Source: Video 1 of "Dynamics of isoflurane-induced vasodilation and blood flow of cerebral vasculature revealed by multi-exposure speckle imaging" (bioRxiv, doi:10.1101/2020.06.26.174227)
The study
The authors image the cortical surface of head-fixed C57BL/6J mice through a cranial window over somatosensory cortex, as the awake animals are given isoflurane.

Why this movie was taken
It covers the awake-to-anaesthetised transition in one mouse (Subject 1) after about an hour of awake imaging. Isoflurane is set to 2.0% through a nose-cone, which is moved fully over the animal one minute later; a heating pad is added at two minutes. The exact clock time of isoflurane onset is not marked. Left: 5 ms speckle contrast (grey, 0-0.25; darker means faster-moving scatterers, mainly red cells). Right: inverse correlation time, 1/τc (log colour scale, 10^3.0-10^4.8 per s; purple low, yellow-green high), a blood-flow index. The paper calls the large central vessel a vein; areas between vessels are parenchyma. Frames are rigidly aligned; 1/τc is smoothed over 5 frames. Acquisition about 2.5 frames/s; printed clock 62:03 to 65:00 (min:s). Scale bar 1 mm, per the matching figure. Animal motion can alter contrast.

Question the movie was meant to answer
Do surface vessel appearance and blood flow change during anaesthesia induction, and if so where and when?

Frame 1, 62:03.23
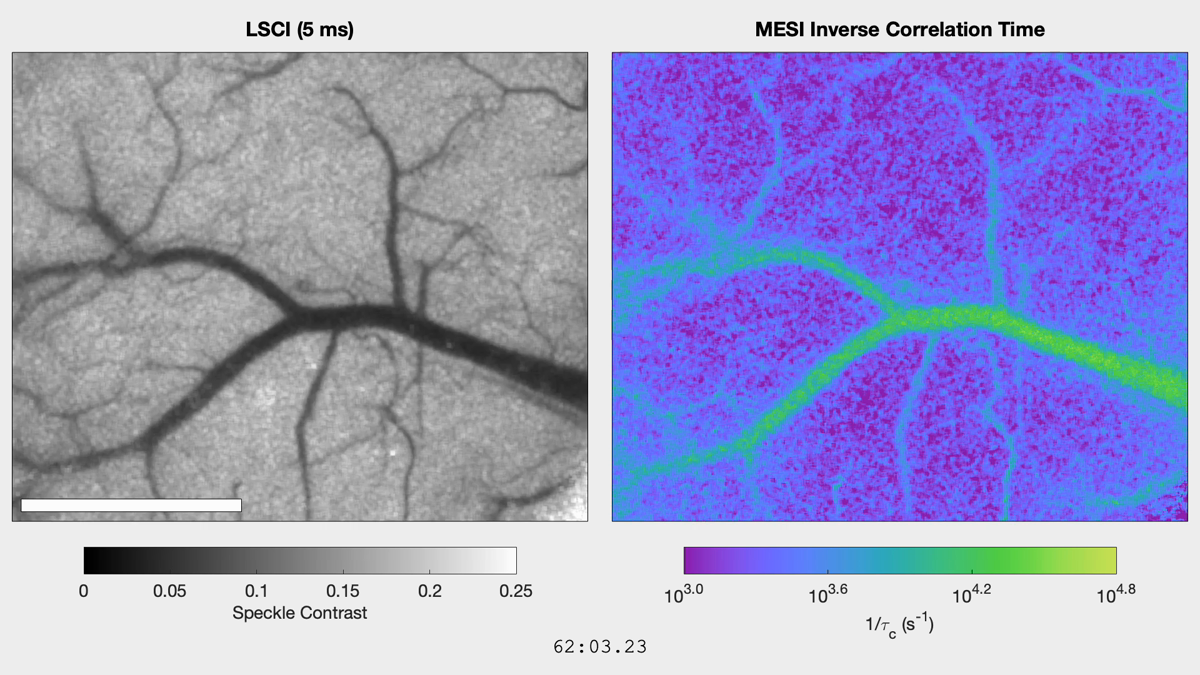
The surface vessels of the somatosensory cortex are carrying blood across the brain of a mouse that still looks close to its awake baseline. Two large tributaries and several finer branches join a central vein, which widens to roughly 0.1-0.2 mm; this converging layout suggests that blood drains toward its thickest end. Some of the thin, winding vessels crossing the field are probably pial arterioles, but a single frame cannot separate them from venules. Between them lies parenchyma, fed by capillaries too small to resolve.

Red cells move fastest in the vein, where speckle contrast is lowest and 1/τc lies mostly around 10^4.0-10^4.4 per s. The tributaries sit near 10^3.9-10^4.0, finer branches near 10^3.5-10^3.7, and parenchyma mostly between 10^3.0 and 10^3.5, as expected for slow capillary flow.

In the awake cortex, arteriolar smooth muscle keeps a resting tone that sets resistance and matches supply to neuronal demand. Isoflurane depresses neurons, but in other studies it also dilates cortical arterioles (PMC11568297) and raises flow within minutes despite lower demand (PMC10030663). The experiment tests whether that happens here, and where first. Narrow, sharply bounded branches and low parenchymal flow suggest that tone is still intact, although the onset of isoflurane is unmarked, so this frame is a reference rather than a proven pre-drug state.

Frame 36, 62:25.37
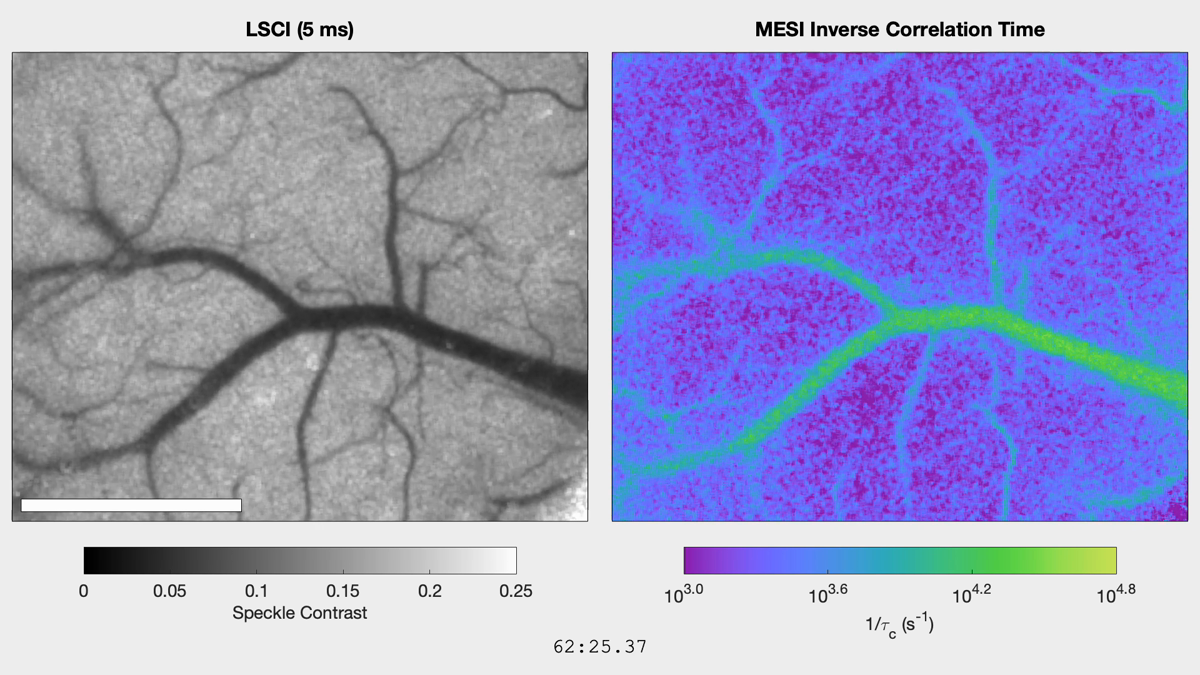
The cortical circulation is essentially holding its awake state: over these 22 seconds no vessel clearly widens or narrows, and flow shows no sustained rise or fall. The central vein dips slightly in 1/τc and recovers, staying around 10^4.1-10^4.2 per s, and parenchyma remains mostly below 10^3.5. Fluctuations this small could come from breathing, slow vasomotion, arousal or slight movement, so they are not evidence of a drug response.

A few thin, winding vessels, including one beside the lower tributary, stand out a little better at the end, while tissue speckle contrast is marginally lower. If these are arterioles, faster red-cell flow through them could be the earliest sign of relaxing muscle, but one frame near the noise level cannot establish that. Stable venous and parenchymal flow suggests that any isoflurane reaching the brain has not yet substantially lowered resistance across this territory.

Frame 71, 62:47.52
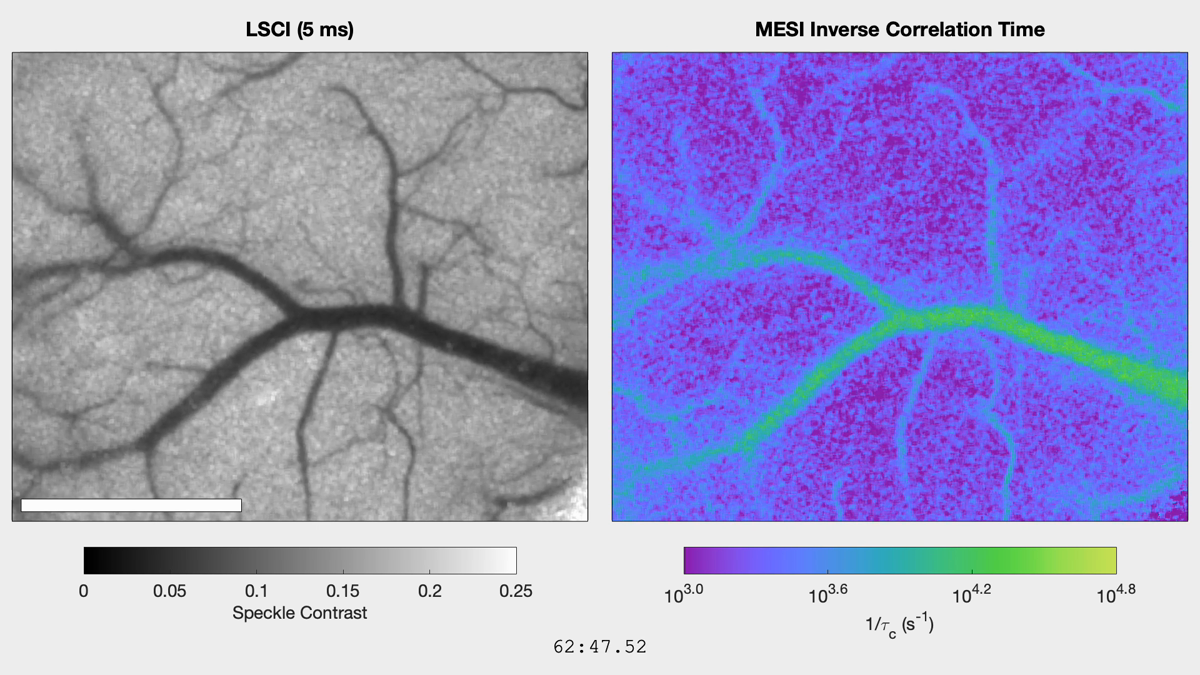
The cortical circulation still holds its resting state: no vessel clearly changes calibre, and parenchymal 1/τc remains mostly below 10^3.5. Flow in the central vein wavers and ends slightly lower, with its upper tributary also a little slower, but these shifts are no larger than the ups and downs along the way. Breathing, spontaneous vasomotion or changing arousal could cause them, so they do not establish a fall in cortical demand.

The thin, winding vessels that stood out marginally earlier have not progressively widened or sped up, which weakens the suggestion that their smooth muscle was beginning to relax. Arteriolar tone therefore probably still limits inflow. Isoflurane must build up in the lungs, blood and brain before it can act on vessel walls, so a delay is plausible; with onset unmarked, these frames cannot tell delayed delivery from a delayed vascular response.

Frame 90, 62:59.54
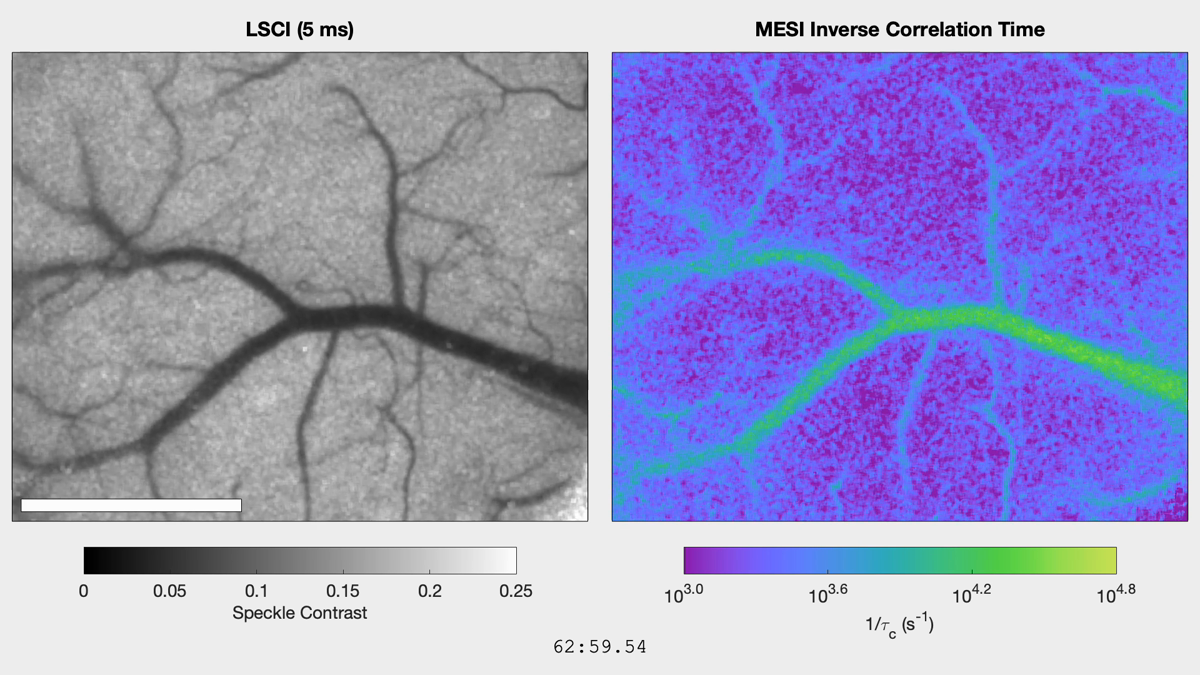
The cortical circulation is still at rest: drainage only recovers from its small dip. Red cells in the central vein speed up again from about 62:50, and by 62:57-62:59 its 1/τc is back near 10^4.2 per s, as in the first frame. The upper tributary, slower at the last note, returns to about 10^3.9, and the lower tributary stays near 10^4.0. The earlier slowing was therefore a passing fluctuation, and this recovery is not a gain over baseline.

No vessel widens, the thin, winding vessels do not speed up consistently, and parenchymal 1/τc stays near 10^3.2, so the frames show no arterioles opening. Swings of this size and pace fit spontaneous vasomotion or changing breathing, blood pressure or arousal in an awake mouse.

Only the very last frame hints at something new: parenchymal speckle contrast drops by about 3% in 0.6 seconds, at the edge of the earlier swings, with no matching change yet in 1/τc. It could be faster red-cell motion or a slight body movement; a single frame cannot tell.

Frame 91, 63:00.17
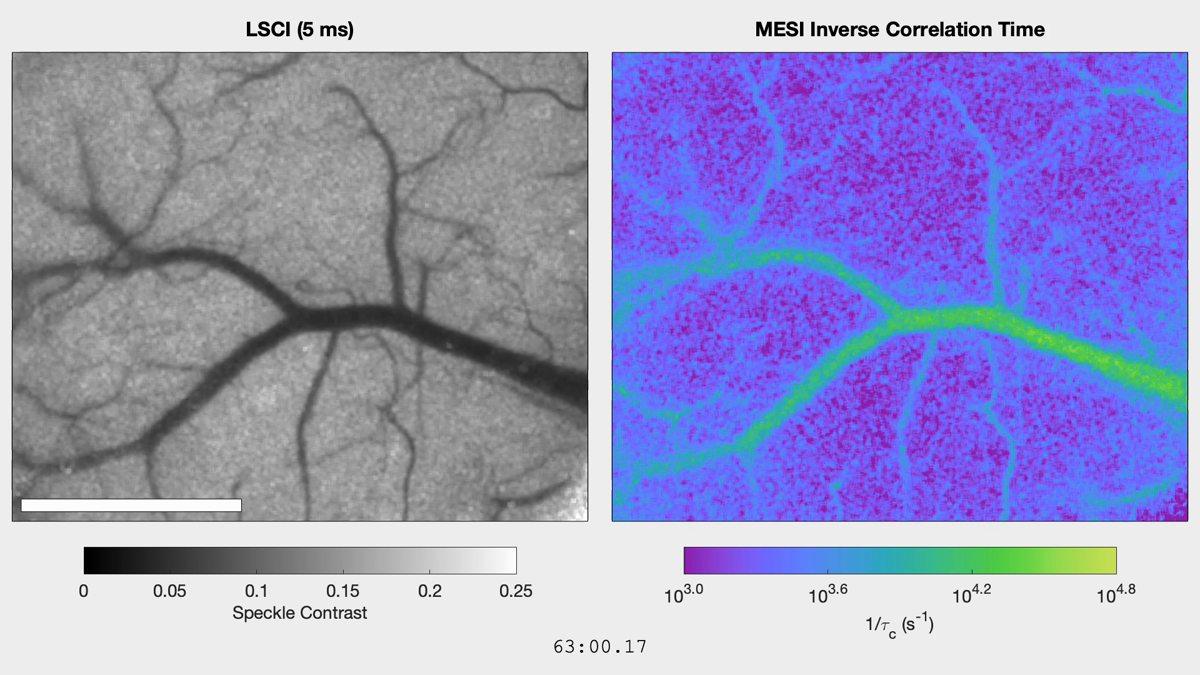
Something begins to stir the whole cortical field: parenchymal speckle contrast falls by about 6% in these 0.6 seconds, the sharpest step so far, continuing the small drop of the last frame. Contrast falls in vessels and tissue alike, so this is not one vessel opening, and no calibre changes.

The flow index has barely followed. Parenchymal 1/τc edges up and fewer patches sit at its lowest values, while the central vein and both tributaries hold at baseline. Because 1/τc is smoothed over five frames, it should lag a sudden change, so a real rise in red-cell speed could be starting.

A breath or body movement, which blurs speckle everywhere at once, explains so abrupt and uniform a step at least as well. If isoflurane was switched on near the start of the movie, the nose-cone would be moved over the animal about now, and handling or scent could rouse it. That timing is a guess. Drug acting on arteriolar muscle would be expected to build more slowly, so arteriolar relaxation is not shown.

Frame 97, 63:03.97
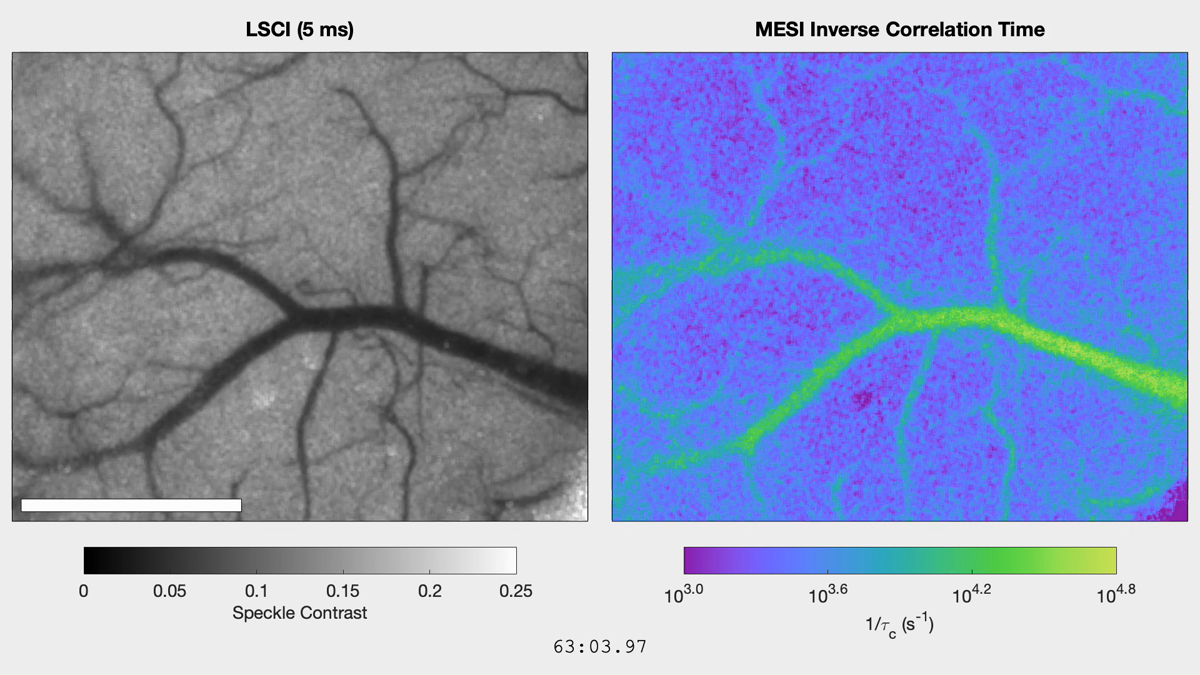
Blood flow now rises across the whole cortical field, well beyond the earlier swings. Parenchymal 1/τc climbs from about 10^3.2 to 10^3.4 per s and patches near 10^3.0 thin out. The central vein gains about half again, to nearly 10^4.4, and the straight branches joining it gain as much; the tributaries rise less. One thin, winding vessel far from the vein does not yet speed up. The contrast drop of the last note was this rise beginning, and four seconds of it fit a single breath poorly.

No vessel widens, so calibre gives no evidence of dilation here. Lower resistance upstream, or a surge in blood pressure, would speed capillaries and veins together. If the nose-cone is being moved now, arousal is a good candidate: locomotion drives robust arterial dilation in awake, head-fixed mice (PMC7556878), whereas freshly inhaled isoflurane should need longer to relax vessel walls. A minute of partial exposure could still contribute.

Movement is part of the picture: as flow rises, parts of the cortex shift by a few micrometres relative to one another. Body motion would raise 1/τc everywhere, so the size of the gain is uncertain.

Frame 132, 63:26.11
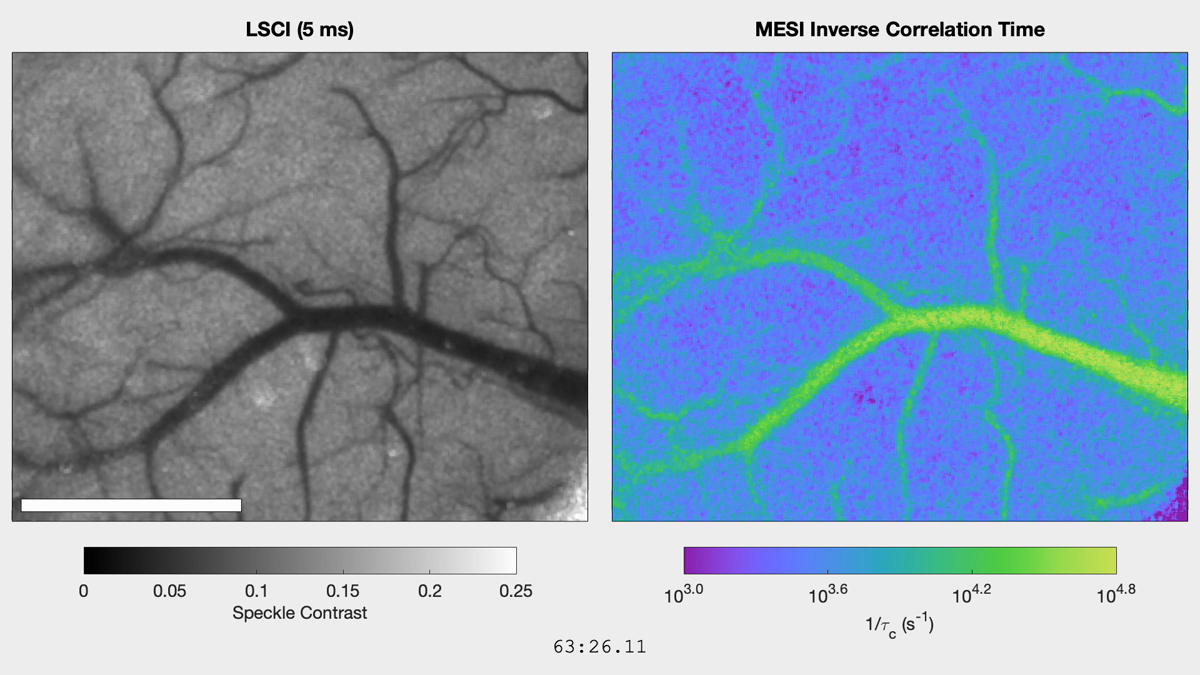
Cortical perfusion keeps the gain of the last note and then climbs further. Only part of the surge reverses: near 63:06-63:09 parenchymal speckle contrast rebounds slightly, yet it stays well below the first minute and 1/τc stays near 10^3.35 per s, while the vein holds about 10^4.4. A brief movement or arousal may have added that transient part, but it cannot explain a rise that persists. From about 63:12 red-cell flow builds in nearly every vessel and in the parenchyma; by the end the central vein reaches about 10^4.55 and tissue about 10^3.5, somewhat higher near the vein's downstream half.

The thin, winding vessels now join in. One far from the vein, which had not sped up during the surge, roughly doubles its 1/τc after about 63:11, and others stand out beside the vein and around the lower tributary. If these are arterioles, faster inflow matched by faster drainage fits falling upstream resistance, probably as isoflurane begins relaxing arteriolar smooth muscle. Blood pressure or carbon dioxide could contribute.

Several finer vessels also start to look wider, by some 5-8% in branches joining the vein, which did not widen in the faster surge. The large veins have scarcely widened.

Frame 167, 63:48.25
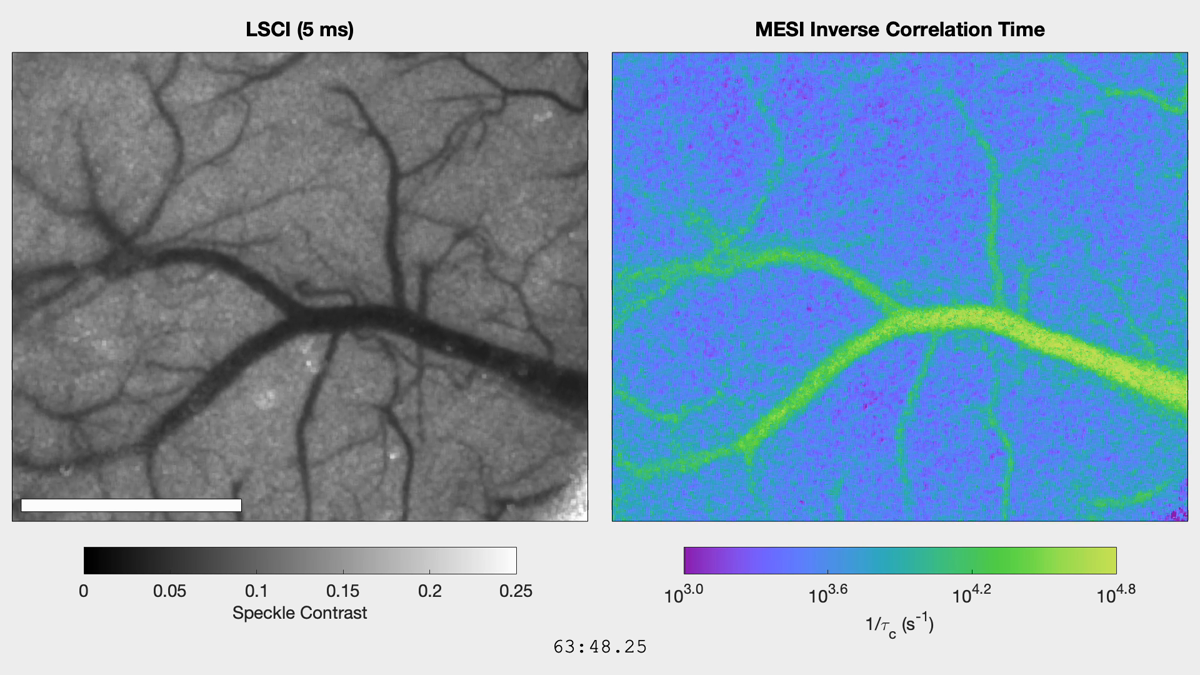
Cortical perfusion settles onto a raised level, with its climb now slowing. The parenchyma creeps from about 10^3.50 to 10^3.54 per s, with small dips between gains, and the central vein holds its fast drainage near 10^4.6. Most finer surface vessels share this modest rise; the branch below the vein stays level. Similar gains in thin vessels, tissue and vein fit a circuit whose inflow has increased, rather than flow shifted from one compartment to another.

Vessel calibre now changes too. Branches joining the central vein are about 8-13% wider than in the first minute, the lower tributary about 7% and the vein itself about 4%, while thin, winding vessels appear roughly a fifth to a quarter wider. The walls stay sharply defined, and the earlier surge raised flow without any widening, so this is unlikely to be only faster flow making vessels darker.

More than 30 seconds of raised flow with gradual widening fits relaxing arteriolar muscle, probably under isoflurane, better than brief arousal. Vein walls may be relaxing as well, or filling passively as more blood arrives. Carbon dioxide from changing breathing could dilate vessels in the same way.

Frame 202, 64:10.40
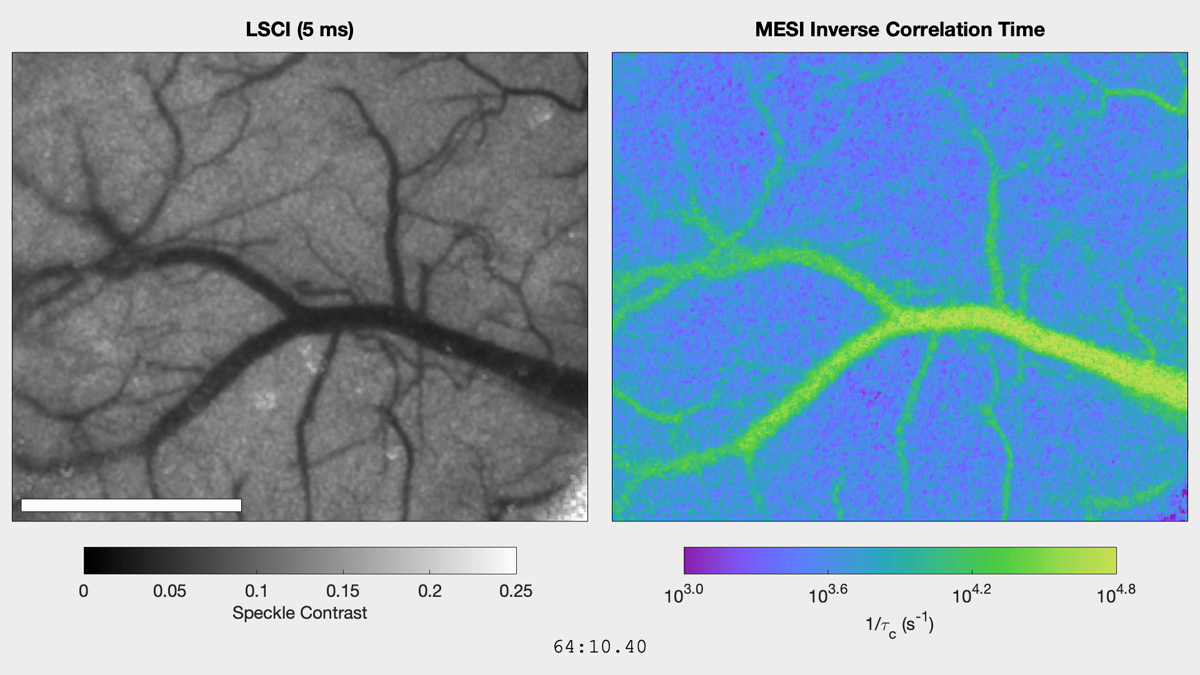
Drainage through the cortical surface veins strengthens slightly, most visibly in the two tributaries, while parenchymal perfusion swings around its raised level with little net gain. Tissue 1/τc dips near 64:00, rises diffusely to about 10^3.65 per s at 64:04, then returns to 10^3.5-10^3.6.

That swing is probably not a wave of capillary flow. The central vein and tributaries do not speed up with it, the tributaries even read slightly slower, and tissue speckle contrast does not fall as it should if red cells moved faster. Movement or a change in breathing probably alters the fitted 1/τc; if isoflurane began near the movie's start, the heating pad would be added about then.

Vessel widening continues regardless. Branches joining the vein are now about 13-16% wider than in the first minute, the lower tributary about 13%, and the upper tributary and central vein about 5-6%; the thin vessel looping beside the venous junction also stays broader and darker. Slow widening with sustained drainage points to relaxing vessel walls, most likely isoflurane acting on arteriolar muscle, with veins relaxing or filling behind it. In other mice isoflurane strongly dilates arterioles, while venules widened clearly in one study (PMC10030663) but not significantly in another (PMC11568297).

